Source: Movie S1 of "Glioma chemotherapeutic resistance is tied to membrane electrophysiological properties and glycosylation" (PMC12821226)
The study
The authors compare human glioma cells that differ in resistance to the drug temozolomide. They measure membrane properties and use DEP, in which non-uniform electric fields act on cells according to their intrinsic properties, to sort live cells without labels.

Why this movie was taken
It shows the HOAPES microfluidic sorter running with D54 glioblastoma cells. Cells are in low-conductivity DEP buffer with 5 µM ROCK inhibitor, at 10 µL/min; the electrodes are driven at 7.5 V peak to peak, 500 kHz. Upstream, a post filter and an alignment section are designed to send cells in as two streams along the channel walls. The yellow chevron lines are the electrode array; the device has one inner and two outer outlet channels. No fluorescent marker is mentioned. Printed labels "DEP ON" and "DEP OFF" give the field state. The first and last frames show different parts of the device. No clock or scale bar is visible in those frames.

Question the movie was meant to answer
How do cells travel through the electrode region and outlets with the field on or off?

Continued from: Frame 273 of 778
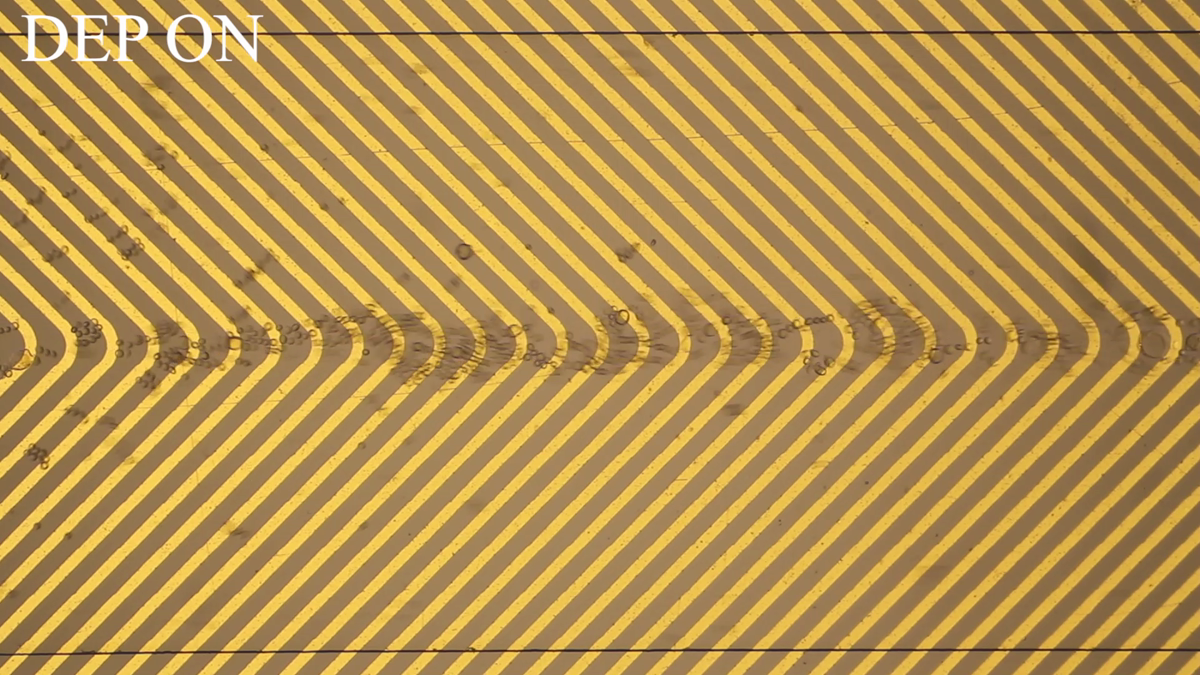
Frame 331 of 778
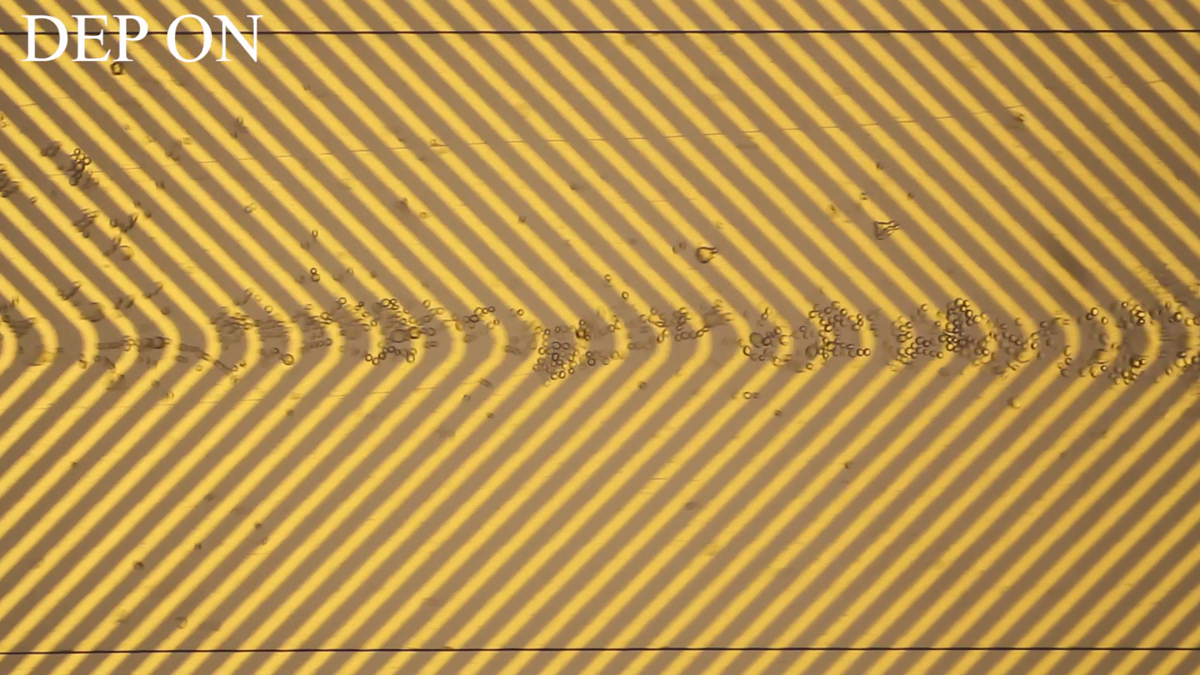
Polarization keeps steering D54 cells inward, and large cells continue to respond very differently. One enters on an arm and slides obliquely along the slanted electrodes toward the midline, with another behind it on a similar path. The large cell that escaped earlier moved about six more electrodes downstream with no clear inward drift. The biggest, lobed body stayed on its early tip until a small group arrived beside it, then shifted about half a spacing into the next gap and slowed again; the neighbours may have helped to free it, though one coincidence proves little. These contrasts strengthen the view that height above the metal or membrane and cytoplasmic properties, rather than size alone, decide capture, although the escaper could still be a bubble.

New clusters have refilled that arm while the opposite one is sparse, so supply is uneven between the wall streams. Along the midline, dense packs alternate with thin stretches and travel downstream, consistent with pulsed loading and stop-and-go release.

The view has begun to pan, so the crisp downstream pack is moving, not held. Near the first tips, a row of cells smears with the electrodes, so these remain slow. Focusing persists throughout.

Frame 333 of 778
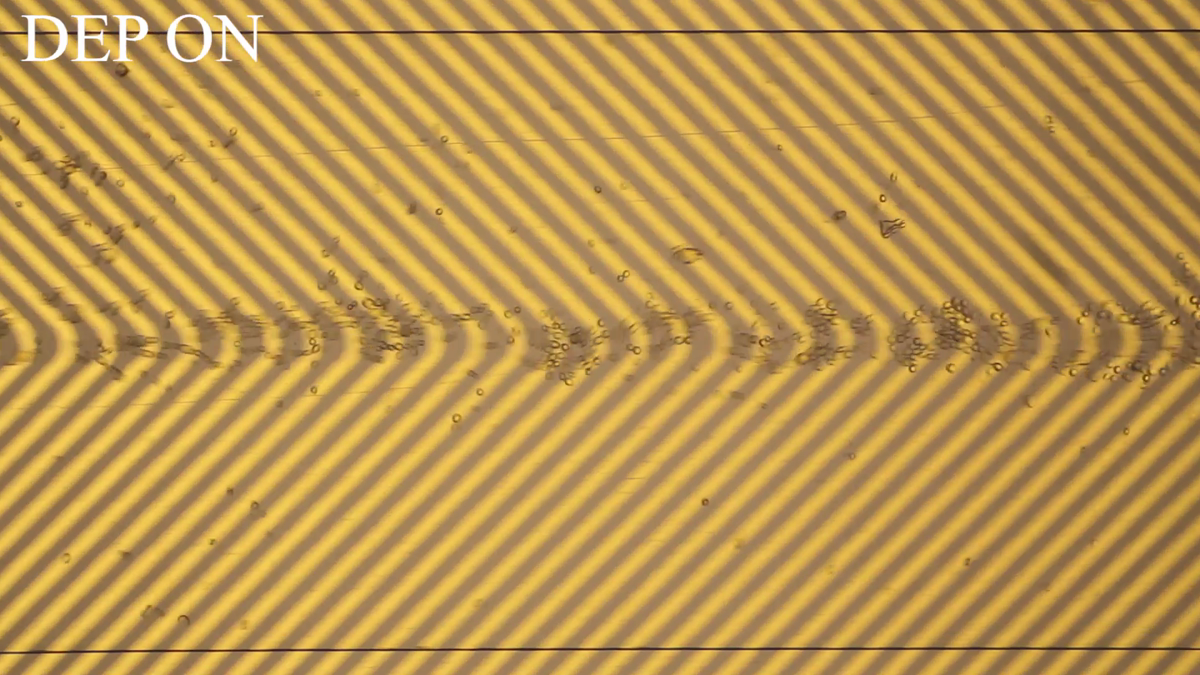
The D54 cells are still in stop-and-go transport, with released groups catching up to restrained ones. Measured against the metal as the view pans downstream, a pack along the midline advances most of an electrode spacing while the pack ahead gains less than half, narrowing the gap between them. This supports bunching by unequal release. Upstream, a midline row of touching cells hardly moves and still spans several gaps, consistent with dipole-coupled chains. On one arm, a compact cluster that had been moving with the view now smears and seems looser, having advanced about a third of a spacing. It has probably slowed again, and drag may be pulling its members apart.

A large cell well off the midline, probably the earlier escaper, creeps forward far less than an irregular clump farther down the same arm. I had suggested it rides above the strong field; that alone would not explain such slowness. It may instead be travelling near the channel ceiling, where both flow and field are weak, or be a bubble there.

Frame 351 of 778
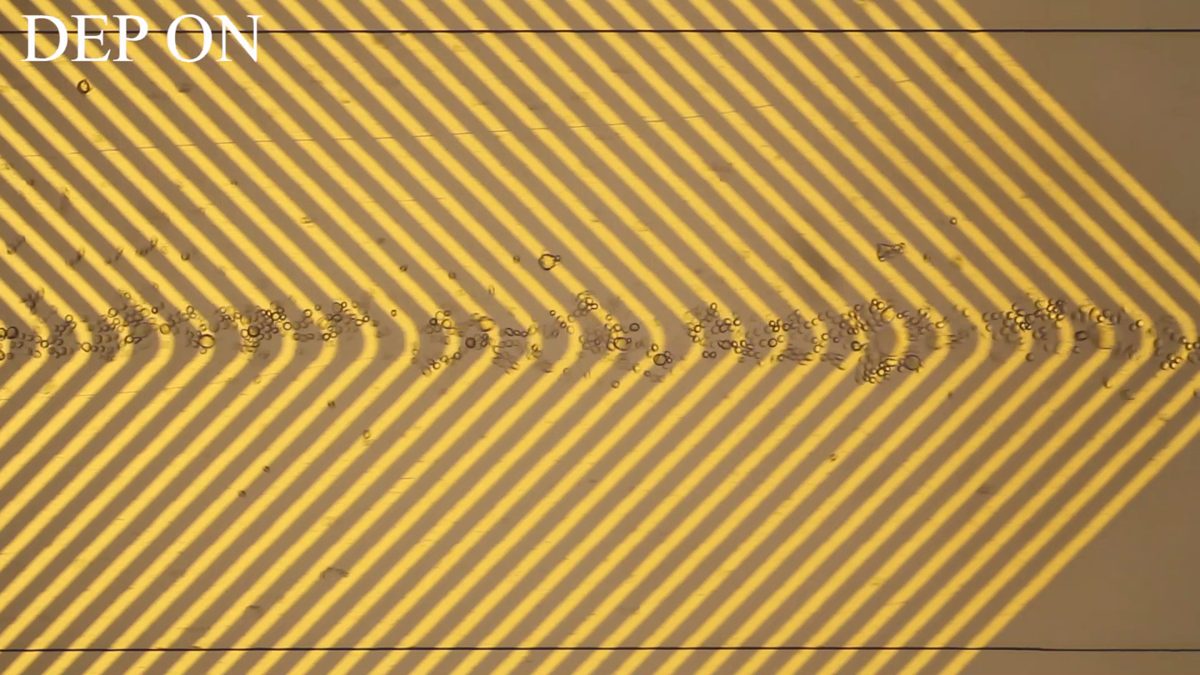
Attraction keeps the D54 cells focused all the way to the end of the array, which now comes into view. The midline band reaches the last tips as dense packs separated by thinner stretches, while the outer arms and the visible open floor beside the array are nearly empty. Measured against the metal, downstream packs advance by roughly four electrode spacings and remain separated by thinner stretches, so unequal release does not always close gaps. Large and small cells share the band.

Weaker guidance still adds a little here. Single cells beside the irregular clump overtake it while drifting inward; the clump itself crosses between five and six spacings and moves inward more slowly. Polarization therefore probably still steers fast cells, with height or membrane properties setting how much.

The slow large object gains only about two spacings, less than half as far as the clump, and barely turns inward, which keeps a ceiling position or a bubble plausible. Another large cell nearer the wall moves faster, also with little deflection. Release beyond the last electrode is not yet visible.

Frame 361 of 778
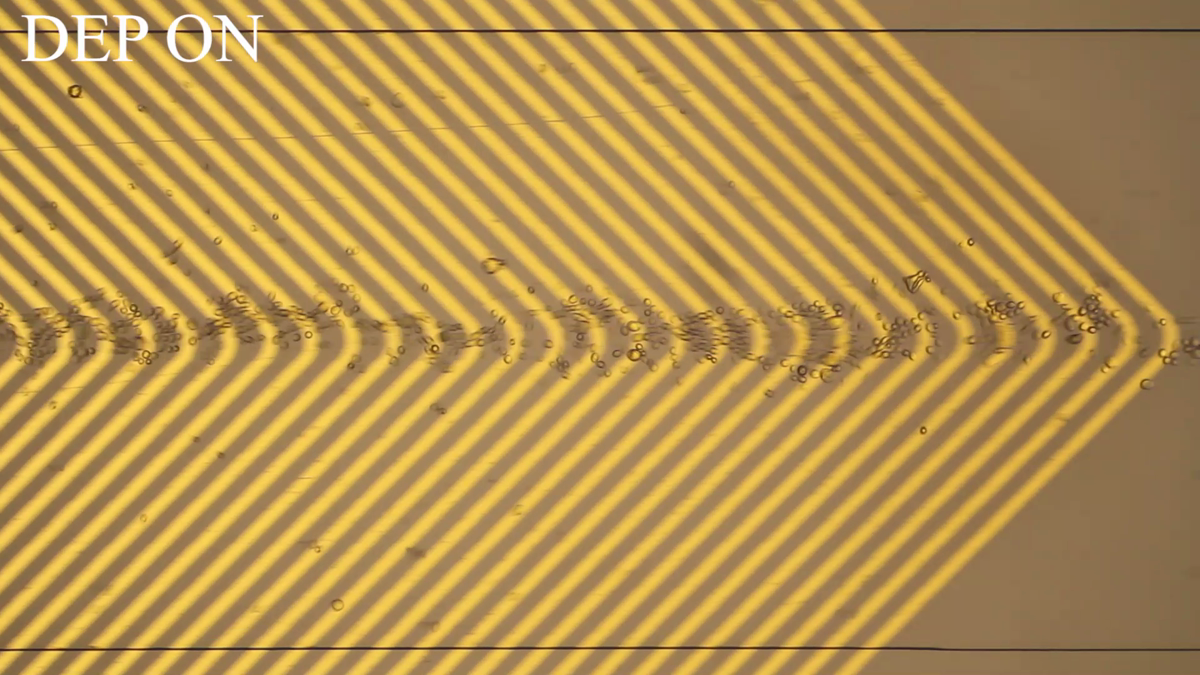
The first visible D54 cells are now leaving the array still focused. A small group advances more than two electrode spacings and crosses the last tip, with its leading members just beyond the metal and still on the midline. A large round cell beside them also clears the last arm, slightly off centre. Beyond that edge the field should fall away, leaving flow to carry them, but the view does not yet show whether they spread.

Just upstream, a pack splits. Its lower cluster smears and advances only about one spacing, while some neighbours keep pace with the view. Attraction therefore still competes with drag near the exit, so cells probably leave in bursts.

The irregular clump turns inward as it crosses about three electrodes, and a nearby single cell does much the same, so late steering continues. The clump's changing angular outline suggests tumbling, and it may be debris rather than cells. The slow large object advances about one spacing with almost no deflection, so it remains unexplained.

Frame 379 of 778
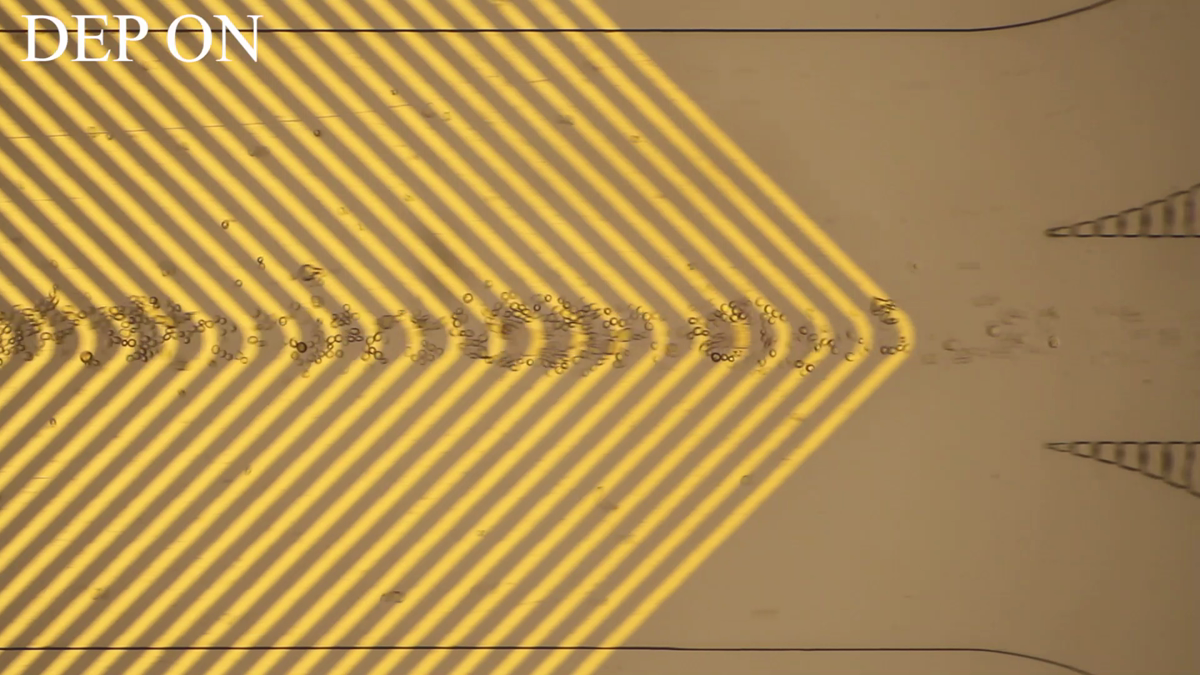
The D54 cells are now carrying their focused position beyond the electrodes toward the inner outlet. Once past the last tip, the field should fall away and drag goes unopposed. The packs upstream advance about four electrode spacings, whereas released cells move faster, and the pack leaving the tip thins into separate, faint streaks. These stay roughly as narrow as the band, well inside the two dividers, as expected in smooth laminar flow where cells have too little time to spread sideways. The off-centre large cell was also lined up inside a divider when it left view.

A few faint streaks pass on the wall sides, probably weakly guided cells heading for the outer outlets; a large cell there crosses about seven spacings with only slight inward drift.

The irregular clump slides inward to the last tip over about five spacings. The slow large object gains less than two, still barely turning. With the field on throughout, only the DEP OFF condition can show how much of this focusing depends on polarization.

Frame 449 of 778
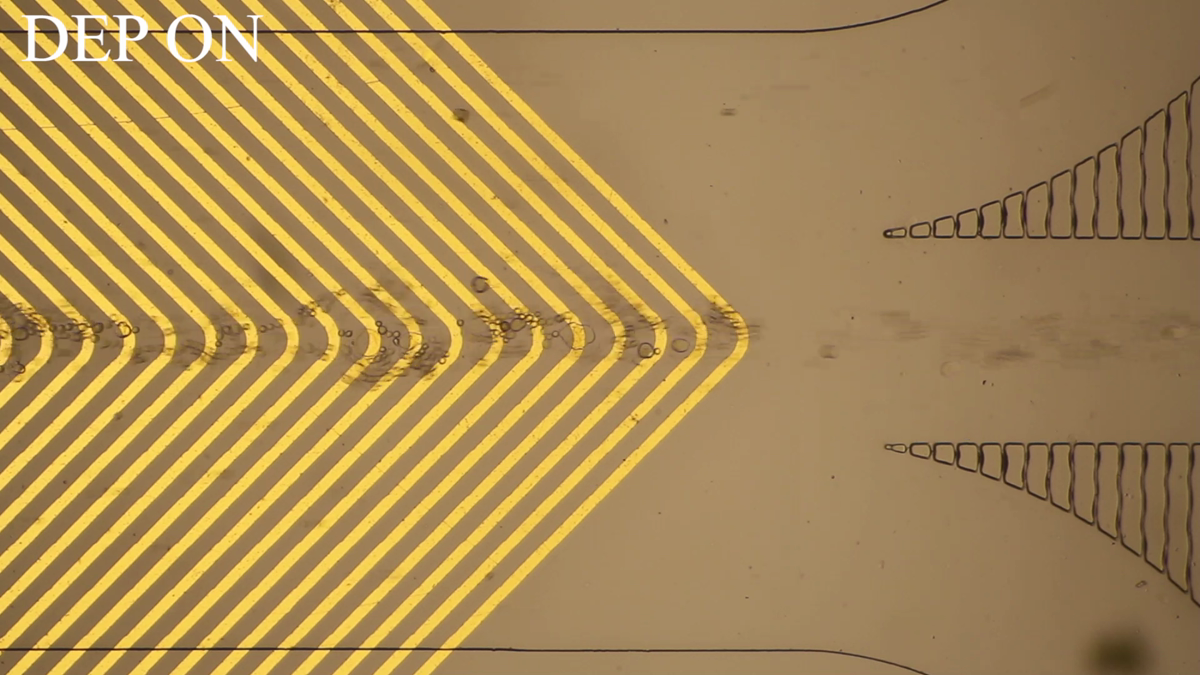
The focused D54 cells keep leaving the array in bursts, and the flow carries them toward the inner outlet. With the view now still, sharpness again marks restraint. Small rows of crisp cells sit beside smeared packs only an electrode or two away, so attraction is still catching some cells while drag carries others. A pack streaks off the last tip, and released cells ahead form a band that stays narrow and passes between the dividers. Faster cells and thin stretches upstream fit pulsed release.

Cells that were not guided inward exit differently. A large round cell on a wall side crosses about twelve electrodes at near-constant speed with almost no inward drift, and faint streaks beyond the array bend with the diverging wall toward an outer outlet.

The slow large object gains about eight spacings, steadily and speeding up slightly, with only small inward drift. Such smooth motion without catch and release fits weak attraction, probably high in the channel; a bubble remains possible.

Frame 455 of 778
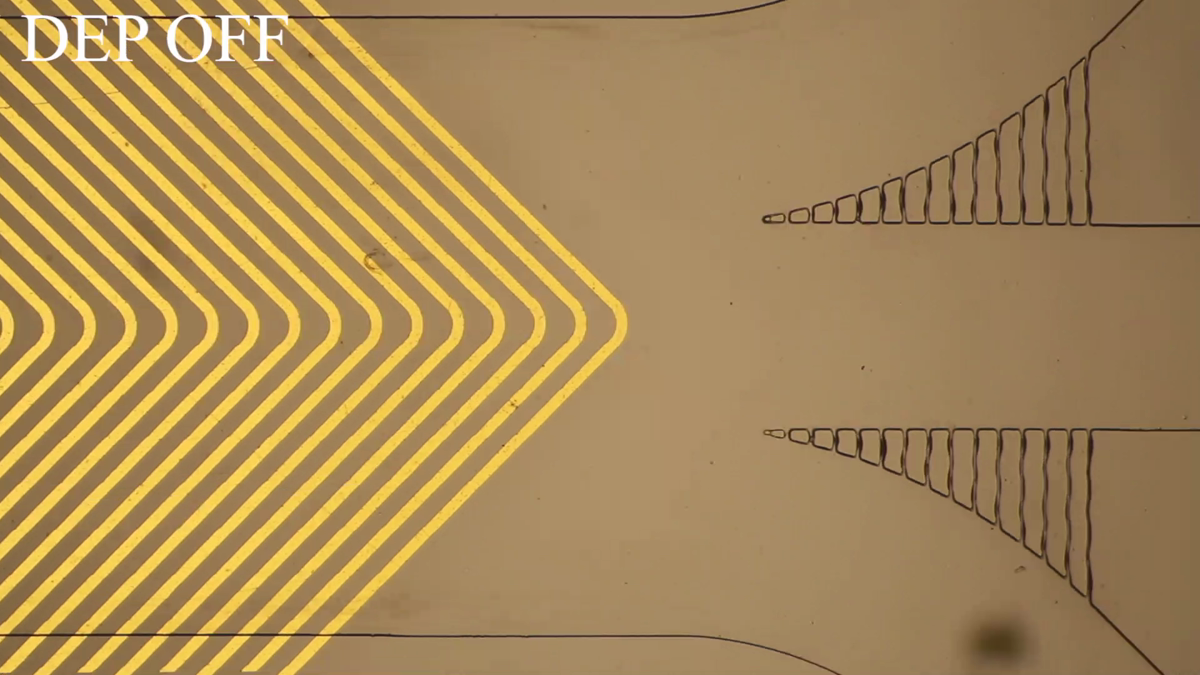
With the field off, the D54 cells lack the force that steered them inward, and the midline over the electrodes and between the dividers is now essentially empty. No cells sit at the tips or line up in chains across the gaps. Faint dark smears instead lie close to both walls beside the array and just beyond it, probably fast, unrestrained cells keeping to the streams they entered in. In laminar flow, such cells should cross the electrodes undeflected and follow the diverging walls to the outer outlets. This supports polarization, rather than channel shape or flow alone, as the cause of focusing.

A blank card separates the two conditions and the view afterwards is displaced, so this is another piece of footage. It does not show the band dispersing at switch-off, and nothing confirms that cell supply or flow is the same. A low supply could also empty the midline, so the wall streams need following. One ring-like mark remains off-centre over the array; it looks like residue, but only time will show whether it moves.

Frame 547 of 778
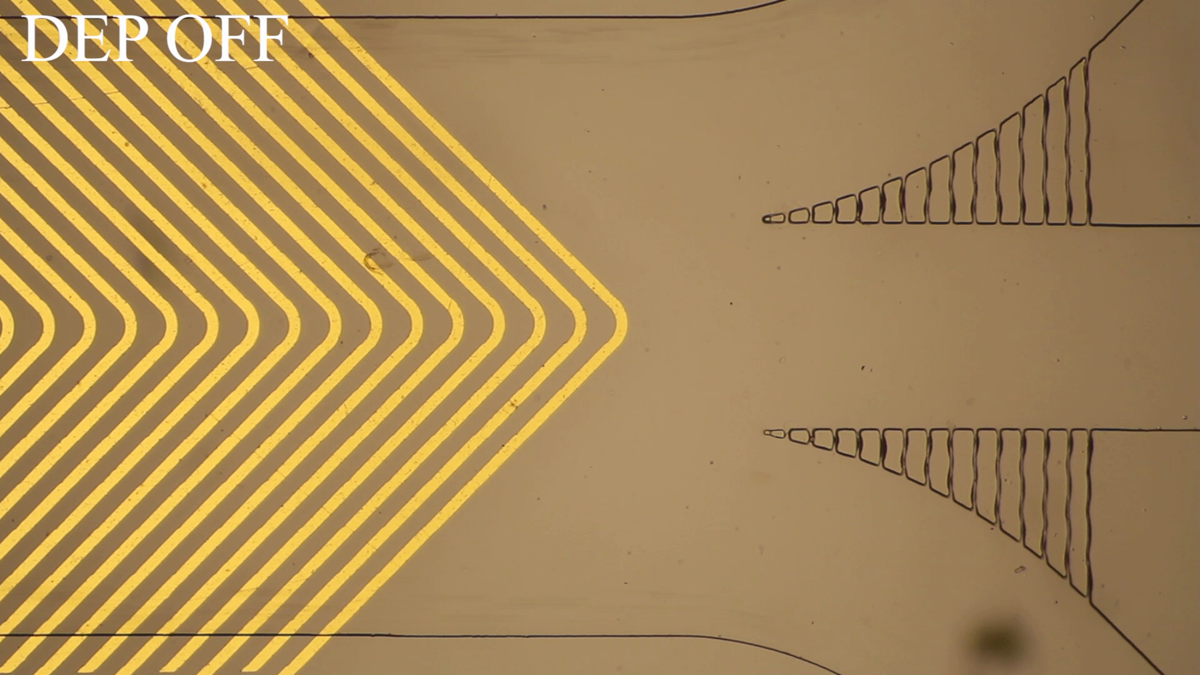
Without the field, nearly all D54 cells keep to the wall streams they entered in and pass the electrodes without visible capture or inward steering. Faint, elongated smears recur along both walls and shift by about two electrode spacings per frame, so cells are crossing too fast to resolve. This weakens my concern that low supply alone emptied the midline, although the number of cells cannot be judged. The smears run parallel to the walls across the slanted electrodes and follow the widening channel beyond them, toward the outer outlets.

The tips hold no cells, and the inner route is almost empty. The exceptions are informative: one faint single streak runs straight along the midline and passes between the dividers, so an occasional cell, or debris, enters off the wall streams and simply stays on its own streamline. A slower dark object away from the midline also crosses without stopping at an electrode, then turns outward beyond the array. Cells this large diffuse far too slowly to cross laminar streamlines during so short a transit. The absence of slow chains on the metal argues that the earlier holding needed polarization, not just stickiness to the electrodes.

The ring-like mark over the array is fixed in place, so it is probably stuck debris or residue.

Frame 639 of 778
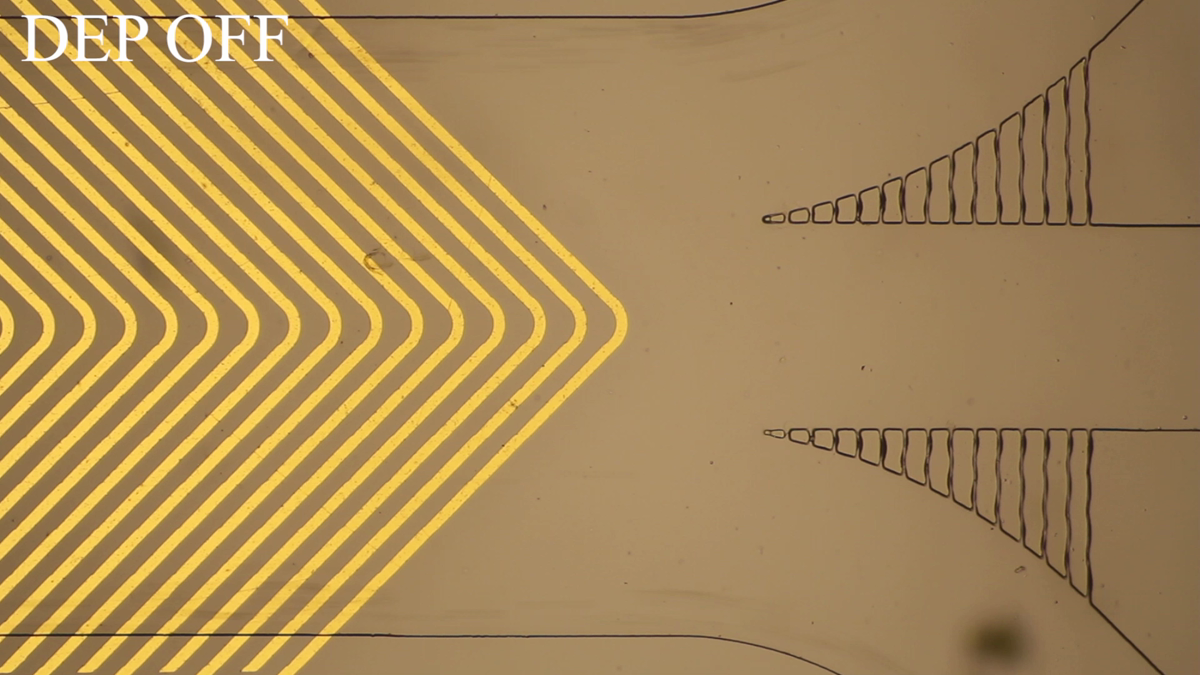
Without the field, D54 cells keep their wall-side paths, with no sign of delayed focusing or build-up on the electrodes. Faint smears near both walls keep changing, while the tips stay clear and the route to the inner outlet is nearly empty. One more faint single streak, well off the wall streams, crosses the array in a straight line and passes just inside a divider. It holds its course across the slanted metal, as expected if unpolarized cells feel essentially only drag and have nothing to slide along. Where a cell enters across the channel's width therefore sets its outlet. The lack of accumulation over this longer stretch further weakens passive adhesion as the cause of the earlier slow clusters.

Just beyond the array, smears on both sides tilt outward as the channel widens, the direction expected for cells following streamlines toward the outer outlets. They run a little inside the walls, probably reflecting upstream alignment, cell size and perhaps weak hydrodynamic lift. The cells in the dense streams are too blurred to count or follow into an outlet, so this supports the change in route but cannot give a sorting efficiency.

